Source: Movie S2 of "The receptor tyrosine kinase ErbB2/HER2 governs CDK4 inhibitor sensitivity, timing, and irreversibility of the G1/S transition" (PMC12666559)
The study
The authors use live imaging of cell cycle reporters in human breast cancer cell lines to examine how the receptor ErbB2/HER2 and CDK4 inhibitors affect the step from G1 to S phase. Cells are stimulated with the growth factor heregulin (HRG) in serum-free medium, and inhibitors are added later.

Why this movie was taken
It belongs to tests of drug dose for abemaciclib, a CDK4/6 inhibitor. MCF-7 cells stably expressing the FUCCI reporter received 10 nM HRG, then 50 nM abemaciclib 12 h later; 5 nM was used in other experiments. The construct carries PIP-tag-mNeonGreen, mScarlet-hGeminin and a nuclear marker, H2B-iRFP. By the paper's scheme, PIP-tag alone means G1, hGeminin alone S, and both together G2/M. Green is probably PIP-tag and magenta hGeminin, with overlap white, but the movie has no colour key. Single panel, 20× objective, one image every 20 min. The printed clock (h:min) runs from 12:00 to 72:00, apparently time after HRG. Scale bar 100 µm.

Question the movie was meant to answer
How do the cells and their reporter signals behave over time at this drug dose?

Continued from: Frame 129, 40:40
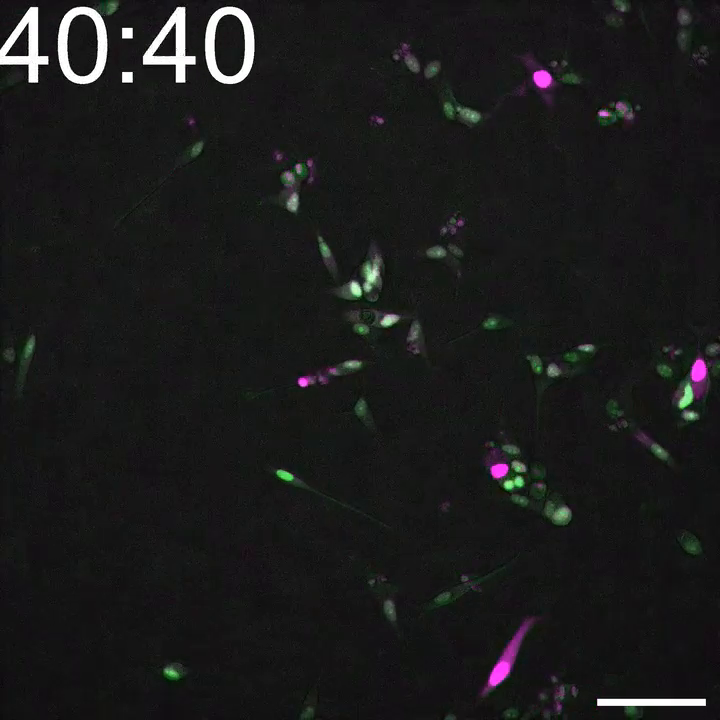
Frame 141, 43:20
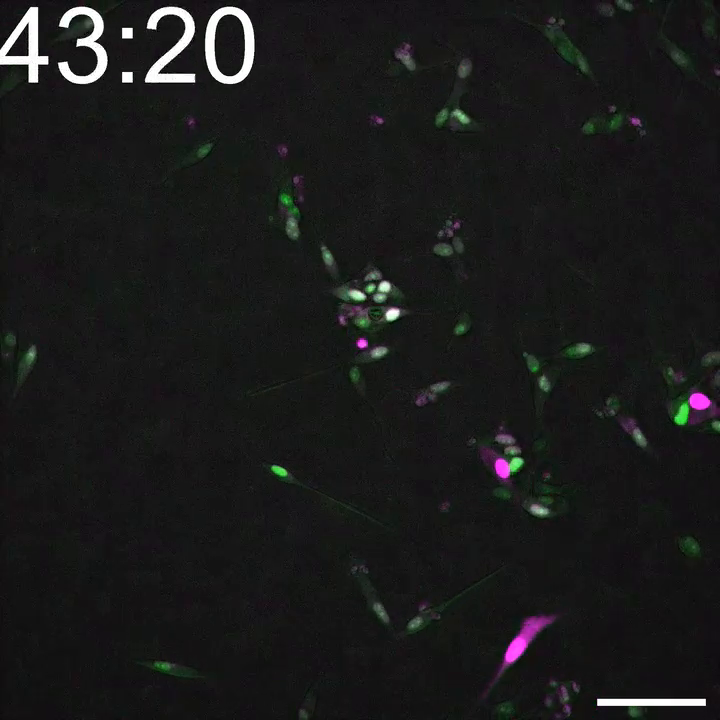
Another long-lived S-like cell reaches mitosis, about 30 h after abemaciclib. The remaining top cell retracts at 41:00, is a smooth ball filled with hGeminin at 41:20 and 42:00, then loses the reporter by 42:20. That abrupt loss, about an hour after rounding, fits APC/C activation at anaphase. PIP-tag cells then occupy the area, but daughters cannot be separated confidently from its neighbour.

The daughters of the upper-chain cell and of the other top cell flatten and keep PIP-tag without strong hGeminin, so they have settled into G1. Abemaciclib could hold them there, but only about 3 h have passed.

The long-followed lower-edge cell still carries hGeminin alone after about 29 h, as do cells in the two right-hand clusters. Several central-cluster nuclei separate and look more evenly double-positive, perhaps late G1, though less overlap could contribute. The isolated lower-left cell re-spreads by 42:00 without resolved division, again favouring a motile pause.

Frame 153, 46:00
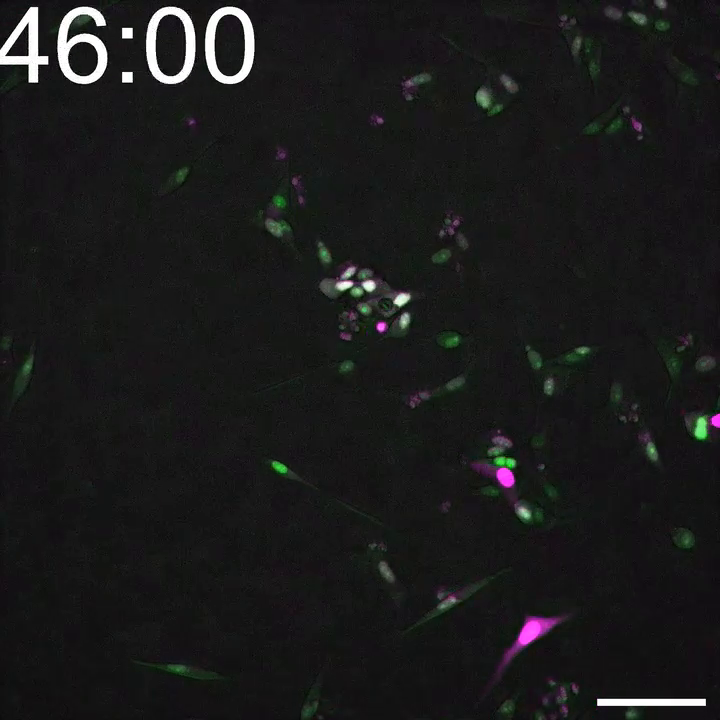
The system shows no new S-phase entry or clear division, about 34 h after abemaciclib, so the existing groups mostly hold their states while moving. The long-followed lower-edge cell has now lacked visible PIP-tag for about 32 h. It keeps a distinct bright nucleus and a spread, migrating body, so it is not in mitosis. Prolonged S phase or a G2 delay with masked PIP-tag both remain possible.

In the central cluster, several nuclei stay strongly double-positive, and none switches to hGeminin alone. They may be waiting in late G1, or already be in G2.

In the lower right cluster, the PIP-tag nucleus beside the hGeminin-positive cell becomes lobed, then appears as two bodies by 46:00. With no preceding hGeminin peak or rounding, overlapping cells or a binucleate cell explain this better than mitosis.

Near the divided top cells, PIP-tag cells draw together into a compact, faintly mixed-signal group, probably by contraction and overlap. The upper-chain daughters show no clear hGeminin rise, consistent with continued G1.

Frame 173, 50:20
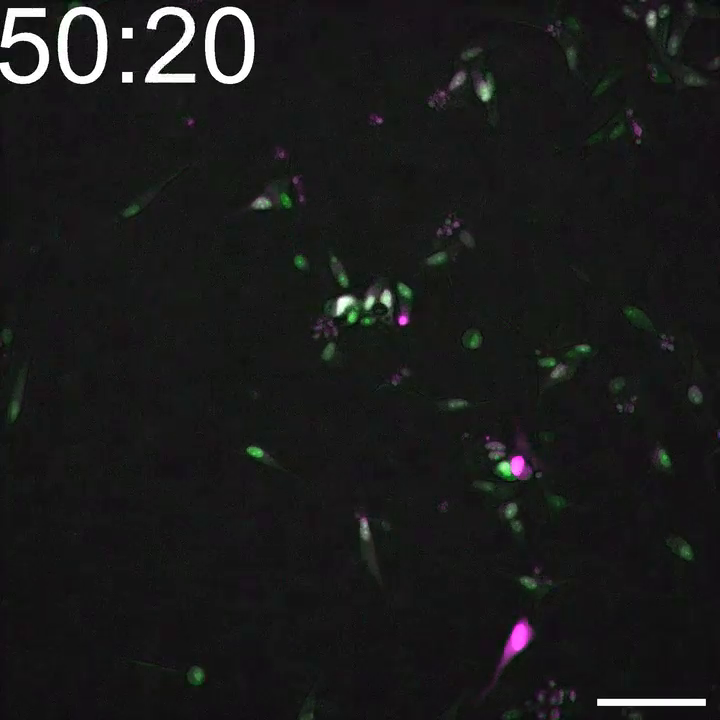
No cell in view clearly enters S phase or divides about 38 h after abemaciclib, while migration and changes in adhesion continue. The long-followed lower-edge cell retracts a process into a teardrop but keeps an intact hGeminin-positive nucleus, now about 36 h without visible PIP-tag. That exceeds the roughly 22 h the upper-chain cell needed to reach division, favouring a true S/G2 delay or arrest.

In the lower right cluster, the hGeminin cell also shortens without mitosis, while the two PIP-tag bodies beside it merge again, consistent with a lobed nucleus or overlapping cells.

A neighbouring spindle retracts abruptly by 48:00, rounds, then re-spreads undivided. The isolated lower-left cell has rounded again, and a PIP-tag cell right of the central cluster stays round for hours with one nucleus; both fit weakened adhesion.

The central cluster stays double-positive. The compact group at the top re-spreads, supporting contraction. One upper-chain nucleus gains mixed signal, possibly rising geminin. The right-hand cluster's bright cells leave view, so their fate is unknown.

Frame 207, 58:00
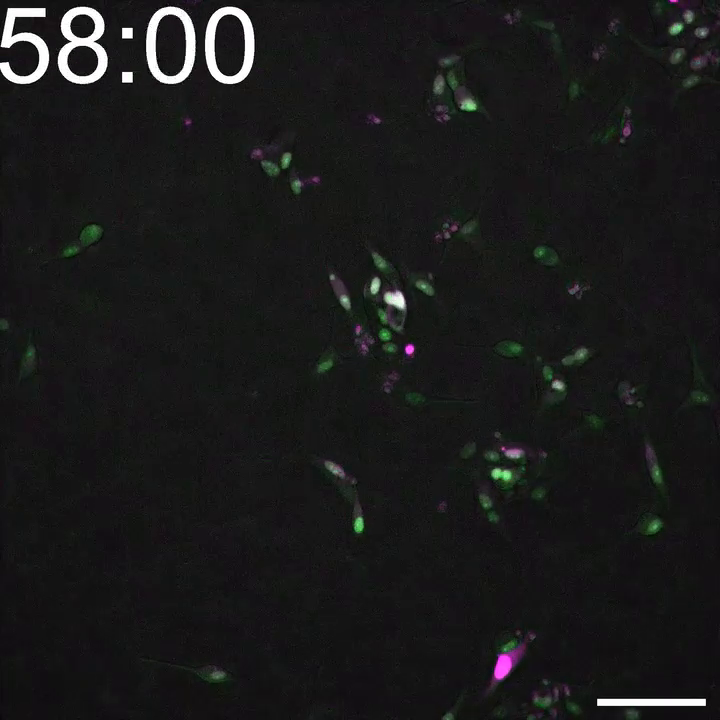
Another S/G2 cell completes mitosis, about 40 h after abemaciclib. The hGeminin cell in the lower right cluster, which had been shortening, fills a large round outline with hGeminin at 51:20, as expected after nuclear-envelope breakdown. By 52:40 the reporter has collapsed and two bodies lie apart, each with a PIP-tag rim and a last trace of hGeminin, consistent with APC/C activation and two daughters in G1. This is the cell that became S-like around 28:00–30:40, so it needed about 22–25 h to divide, much like the upper-chain cell. The daughters then flatten and become too dim to follow.

The long-followed lower-edge cell still carries hGeminin alone after about 44 h, well beyond the cells that divided, strengthening the case for S/G2 arrest.

Most others look G1-like, and no tracked cell clearly enters S phase. The upper-chain nucleus with mixed signal returns to PIP-tag dominance, weakening my suggestion of rising geminin. The central cluster compacts, with fewer strongly double-positive nuclei. The isolated lower-left cell re-spreads undivided, and two lower spindles crawl past each other, so motility persists. An hGeminin-positive cell shows at the top edge by 55:00; its history is unknown.

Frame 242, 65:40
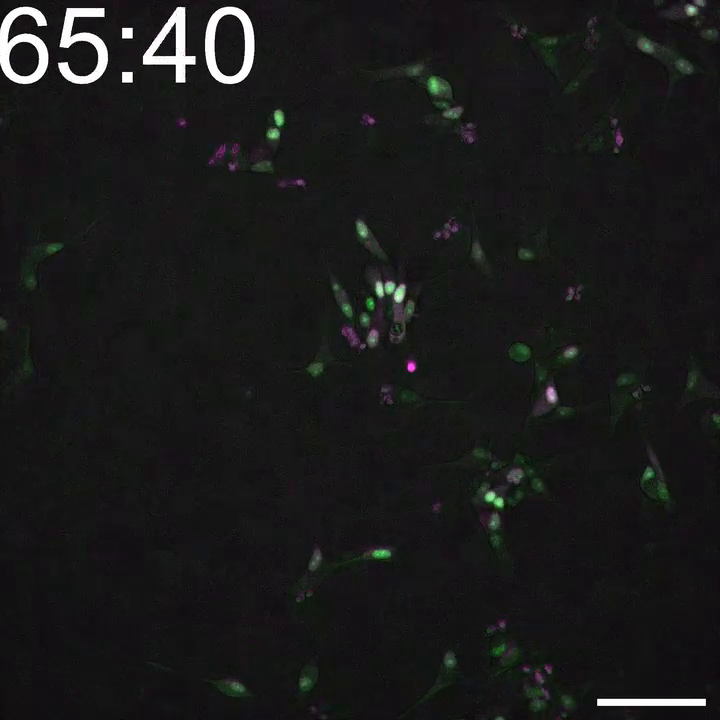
The lower-edge cell finally leaves its S/G2-like state about 49 h after abemaciclib, and it does so without dividing. From 61:20 its hGeminin fades gradually, roughly halving every 40 min and reaching near background by 65:00, whereas the mitotic cells lost it within 20–40 min. Its nucleus stays single and oval, with hGeminin still confined to it, and the cell neither rounds nor splits. A PIP-tag cell lying against it is a neighbour. APC/C-Cdh1 has therefore probably switched back on from S/G2, leaving an undivided, possibly 4N cell in a G1-like state; a general loss of reporter in a failing cell is the alternative, since its own PIP-tag stays weak. In other work, CDK4/6 inhibition can make cells already past G1, including MCF-7, lose CDK2 activity and reactivate APC/C without mitosis, more often when S/G2 is prolonged [PMC10338338]. The arrest I favoured thus ends in exit rather than delayed division.

Elsewhere, a double-positive cell right of the central cluster gains hGeminin from 59:20 to about 61:40, then slips back slightly while keeping PIP-tag, so it has not begun to replicate or is already in G2. Three bright double-positive nuclei in the central cluster shift toward PIP-tag by 65:40, and the mixed-signal nucleus in the lower right cluster dims, probably through renewed geminin degradation. Most cells remain G1-like and motile.

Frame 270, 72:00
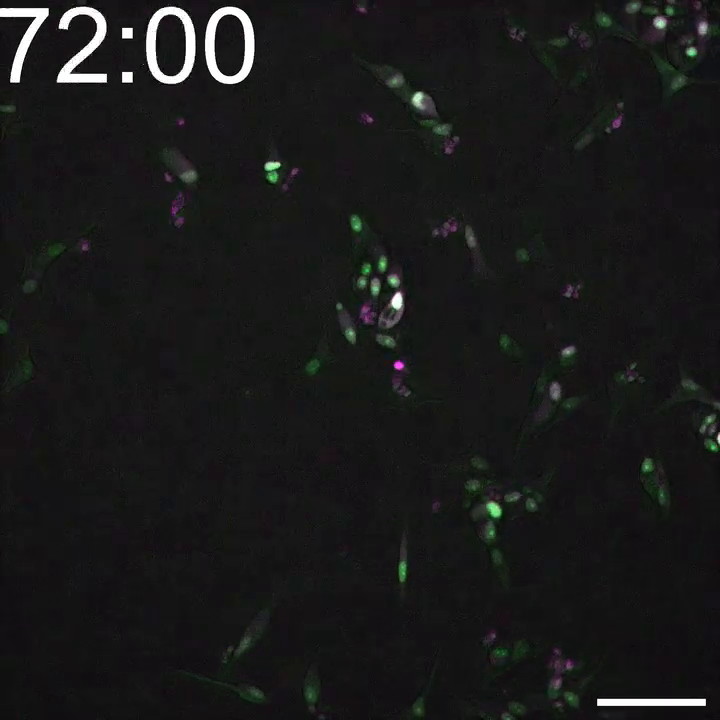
Some cells build up hGeminin again 54–60 h after abemaciclib, but none clearly goes on to lose PIP-tag, so partial advance toward S phase is still not commitment. In the upper chain, two adjacent PIP-tag nuclei, probably the reunited daughters of the cell that divided at 40:20, diverge: one becomes strongly double-positive by about 69:00 while the other stays PIP-tag dominated. If so, these sisters had stayed in G1 for more than a day. A cell near the top also gains hGeminin. Both are probably approaching late G1 with APC/C-Cdh1 weakening, although G2 would look the same.

In the central cluster, two bright nuclei turn PIP-tag dominated, but the third brightens again in both reporters, so its shift toward PIP-tag was temporary. Its nucleus is pushed to one end by the large, vesicle-filled compartment that this cell has apparently carried since drug addition, perhaps a vacuole or an engulfed body.

The double-positive cell right of the central cluster keeps losing hGeminin, ending with both reporters dimmer and undivided, which favours retreat. Cells still separate and migrate, and none that I follow clearly dies; nuclei in view stay at about 70. At 60 h the population is mostly G1-like, consistent with a strong but leaky block, though no untreated cells are shown.

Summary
HRG is known to raise cyclin D-CDK4/6 activity through ErbB2-containing receptors, which starts Rb phosphorylation and opens the way to S phase. Abemaciclib blocks that step. When the drug was added at 12:00, most cells looked G1-like, with PIP-tag dominant. Several cells then lost PIP-tag by 14:00–22:00, probably as CRL4-Cdt2 destroyed it on replicating DNA. Two more became S-like late, one at about 28:00–30:40 and one at 35:20–36:40. Others kept PIP-tag or lost hGeminin again, probably through renewed APC/C-Cdh1 activity.

The committed cells kept hGeminin without visible PIP-tag for many hours. One already S-like at 12:00 divided by 28:40; three more divided by 40:20–40:40 (one pair of daughters less clear), one probably by 42:20 and one by 52:40. hGeminin collapsed within 20–40 min each time. The long-followed lower-edge cell differed: its hGeminin faded over about 3.5 h from 61:20 in an intact, undivided nucleus. Daughters that could be followed stayed mainly PIP-tag positive, though one upper-chain daughter probably became double-positive by 69:00. By 72:00 most cells were G1-like, and migration continued throughout.

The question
The movie answers this partly. It shows how cells behave after 50 nM abemaciclib: most remain G1-like, while a minority enter an S-like state, stay there for a long time, and then mostly divide. Comparing 12:00, 29:20 and 36:40 shows hGeminin-only cells accumulating; 40:20–42:20 shows several leaving that state, and 46:00 and 72:00 show few, then no, bright intact ones. This fits a strong but incomplete G1 block with little renewed entry. The paper's supplement captions this movie as cell death, but in this field I resolve no clear death: nuclei in view go from about 77 to 71 and compact bodies fluctuate without a clear trend. In the companion movie, with 500 nM of a CDK4 inhibitor, nuclei fall by about a quarter and compact bodies rise about fivefold. The movie cannot show that the drug caused what is seen, or how 50 nM compares with 5 nM, because no untreated cells or second abemaciclib dose appear. Cells enter and leave the field, and double-positive cells may be late G1 or G2.

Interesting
1. Committed cells took about 18–25 h from S-like state to division, and the lower-edge cell instead left after about 47 h without mitosis. PIP-tag rose only slightly before division, and bright hGeminin may mask it, so the split between S and G2 is unclear. Exit from S/G2 without mitosis is known after CDK4/6 inhibition, including in MCF-7 [PMC10338338]; here it is one cell, and failing reporter expression is possible. Separate channels, the H2B signal, a CDK2 reporter and DNA content, with untreated controls, would test this.

2. hGeminin rose and fell in several cells without division or clear PIP-tag loss, suggesting reversible APC/C-Cdh1 inactivation before commitment. I am moderately sure, since overlap and focus affect the mixed signal; a compact bright body passing over one central nucleus did exactly that. One lobed nucleus losing hGeminin by 37:20 could instead have skipped mitosis. A CDK2 activity reporter plus DNA-content measurement would separate these.

3. A nucleus curved around a neighbour at 38:20, and the two cells stayed pressed together until they left view about 10 h later. In the central cluster, a nucleus sits beside a large vesicle-filled compartment that apparently persists from 12:00 to 72:00, so it began before the drug could act. Entosis, engulfment or vacuolation is possible, but confidence is low. Confocal membrane and LAMP1 imaging, with ROCK inhibition, would test it.

